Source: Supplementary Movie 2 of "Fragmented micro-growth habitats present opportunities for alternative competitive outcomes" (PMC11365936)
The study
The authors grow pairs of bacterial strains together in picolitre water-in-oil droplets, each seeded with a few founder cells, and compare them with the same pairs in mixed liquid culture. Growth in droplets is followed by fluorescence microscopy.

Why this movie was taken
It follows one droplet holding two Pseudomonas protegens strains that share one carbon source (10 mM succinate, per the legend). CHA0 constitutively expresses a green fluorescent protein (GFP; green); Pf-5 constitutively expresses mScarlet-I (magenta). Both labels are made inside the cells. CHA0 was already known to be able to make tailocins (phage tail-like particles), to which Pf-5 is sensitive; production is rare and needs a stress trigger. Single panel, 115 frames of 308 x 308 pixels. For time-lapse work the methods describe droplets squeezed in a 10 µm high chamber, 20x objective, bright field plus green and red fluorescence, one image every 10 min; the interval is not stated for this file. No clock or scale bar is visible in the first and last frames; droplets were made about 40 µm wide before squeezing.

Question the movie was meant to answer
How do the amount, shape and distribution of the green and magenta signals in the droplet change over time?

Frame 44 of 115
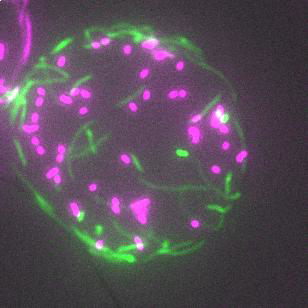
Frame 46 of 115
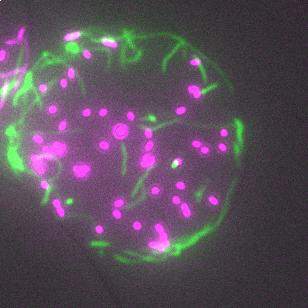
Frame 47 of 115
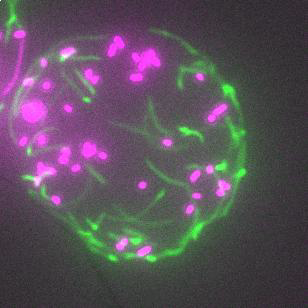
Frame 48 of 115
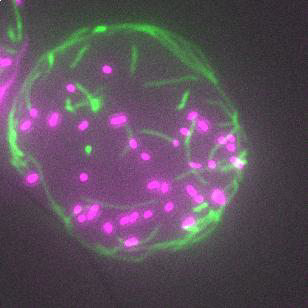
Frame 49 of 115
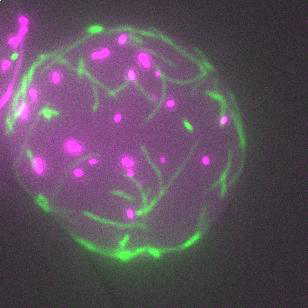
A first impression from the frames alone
Pf-5 death has two separable steps: droplet-wide paralysis, then protein loss about five frames later. Seen: Pf-5 still smears as swimmers at frame 43. By frame 44 nearly all Pf-5 cells are sharp, short bodies, while CHA0 keeps leaving trails and neighbouring Pf-5 still smears. Bodies stay compact and the glow stays patchy until frame 48; from frame 49 bodies vanish and a uniform mScarlet-I haze rises. Known: related tailocins collapse the proton motive force, which drives flagella. Inference: loss of membrane energy precedes envelope failure, so motility would be an earlier, label-free sign of attack than leakage. The background mentions sensitivity but not this order.

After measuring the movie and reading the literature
Attacked bacteria stop swimming before they burst
In one filmed droplet shared by two bacterial strains, nearly all cells of the losing strain stop leaving swimming streaks within one to three frames while the other strain keeps swimming, and only about four to five frames later (40-50 minutes if the stated imaging rate applies) do they start to spill their contents.

What is untested comes first. The film has no tailocin mutant, voltage dye or fast tracking, and only one droplet with lysis was filmed (1 of 1), so the cause is inferred.

In that droplet Pseudomonas protegens Pf-5 is lost in two visible stages. Until about frame 42 its cells swim and leave curved red streaks along the wall; by frame 44 nearly all are short sharp bodies. Streaks make up 20 of 34 Pf-5 objects at frame 41, 8 of 38 at 43, 4 of 37 at 44 and 2 of 36 at 45, so the stop takes one to three frames. CHA0 beside them does not change (streak signal 0.54 before, 0.52 after). Pf-5 in the neighbouring droplet still streak in the same red exposures, which rules out an exposure change, although few cells are in view.

The stopped bodies persist, then disappear over frames 47-53: 46, 40, 26, 15, 9, 4, 3. A red step around the whole visible edge appears at frame 49 after patchy glow at 48. At 10 min per frame bulk leakage lags the stop by 40-50 min.

Some measurements limit this. Streaking was unusually high in frames 38-42, so the drop from the earlier baseline is smaller (0.38 to 0.14). The red floor also rises at 44, so a small early leak is possible. I could not show that growth stops: the two body counts disagree. My first streak measure missed the drop because of glow.

The other movie has no lysis and no abrupt stop; both strains slow gradually, Pf-5 somewhat more. Compact cells alone are therefore no sign of attack. Fig. 5d offers a possible second case: in the full-lysis droplet Pf-5 are all compact at 6.5 h, before haze, but a still cannot show a stop.

The best explanation is CHA0 tailocin #1, known to kill Pf-5. R-pyocins abolish membrane potential, and P. syringae cells die within minutes of tailocin without prompt loss of cell number. Against it, about 50 victims exceeds the mean of 17.6 per burst. CHA0's siphovirus, to which Pf-5 is also sensitive, remains the main rival because the lag would suit a phage.

The source paper reports the lysis and haze and assumes tailocins; I found no mention of an earlier stop. Its nearest predecessor, PMC7815802, shows the attack but, in the passages read, not this order. The order follows from known tailocin action, so this is a new case of a known kind.

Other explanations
1. CHA0 SIPHOVIRUS, alone or with tailocin. Pf-5 is sensitive to both. For: a lag of 40-60 min before lysis resembles a phage latent period, and a lack of proven growth arrest fits too. Against: ordinary infection need not stop swimming at its start (established knowledge). Not excluded. About 0.25.

2. ANOTHER CHA0 TOXIN. No direct evidence either way. About 0.08.

3. Pf-5's OWN PROPHAGE OR AUTOLYSIS. Would have to act in all cells of one droplet while neighbour Pf-5 swim. About 0.04.

4. OXYGEN OR CARBON RUN-OUT. In Movie 1 both strains slow gradually, to 0.06 (Pf-5) and 0.16 (CHA0) in frames 91-115. Pf-5 ends lower there without lysis, so compact Pf-5 alone do not mean attack, and some strain difference in slowing exists. Against here: the fall takes 1-3 frames and CHA0 streaks continue. About 0.03.

5. IMAGING ARTEFACT (red exposure, splice, focus). Against: neighbour red streaks in the same frames, no jump in frame difference at 43-44. Below 0.01.

6. LEAK BEGINS AT ARREST BUT IS SMALL. Core floor and median edge step rise at 44. A small leak is not excluded; bulk leakage at 44 is.

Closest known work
PMC7815802 (opened), nearest: same strains, live imaging; CHA0 cells lyse, release tailocin #1, and nearby Pf-5 lyse, 17.6 per CHA0 cell. Same attack. Passages read give no swimming and no stop-to-lysis delay. Also shows Pf-5 sensitivity to CHA0's siphovirus.
PMC8092213 (opened): P. syringae cells permeable and inactive within 3 min of tailocin, cell number not significantly lower at 4 h. Same order of events; other species, dyes, no motility or protein leakage.
PMC12694933 (opened): review; R-pyocins abolish membrane potential. Predicts a stop; not shown in passages read.
PMC9213528 (opened): receptors for CHA0 tailocin on Pf-5; no motility or timing in passages read.
PMC11004494 (abstract only): Pf-5 swimming genes, no tailocin.
Left as new: the visible order in living, swimming victims (streaks lost across the droplet first, protein lost several frames later). Searches gave no direct report, but cover only titles and abstracts of open papers.

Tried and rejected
- Growth arrest at frame 44: claimed in my first draft, now withdrawn. Peak counts are inflated by streaks before 44, and the bright-body count keeps rising to 46.
- First streak measure (fixed threshold) did not show the drop (586, 431, 686, 750 px at 44-47 against 691 at 43): glow around still bodies was counted as trails. Replaced by a band-pass measure, checked at four further settings; the streaks and their loss are also plain by eye.
- Early object segmentation merged touching cells and showed only a weak drop; its lengths were not used. A check gave no output.
- Swelling or rounding: half-max area 62-96 px at 44-48, 73-107 at 40-43; no usable trend.
- Search for a bursting CHA0 cell: no resolvable green loss; one cell may be too small to see.

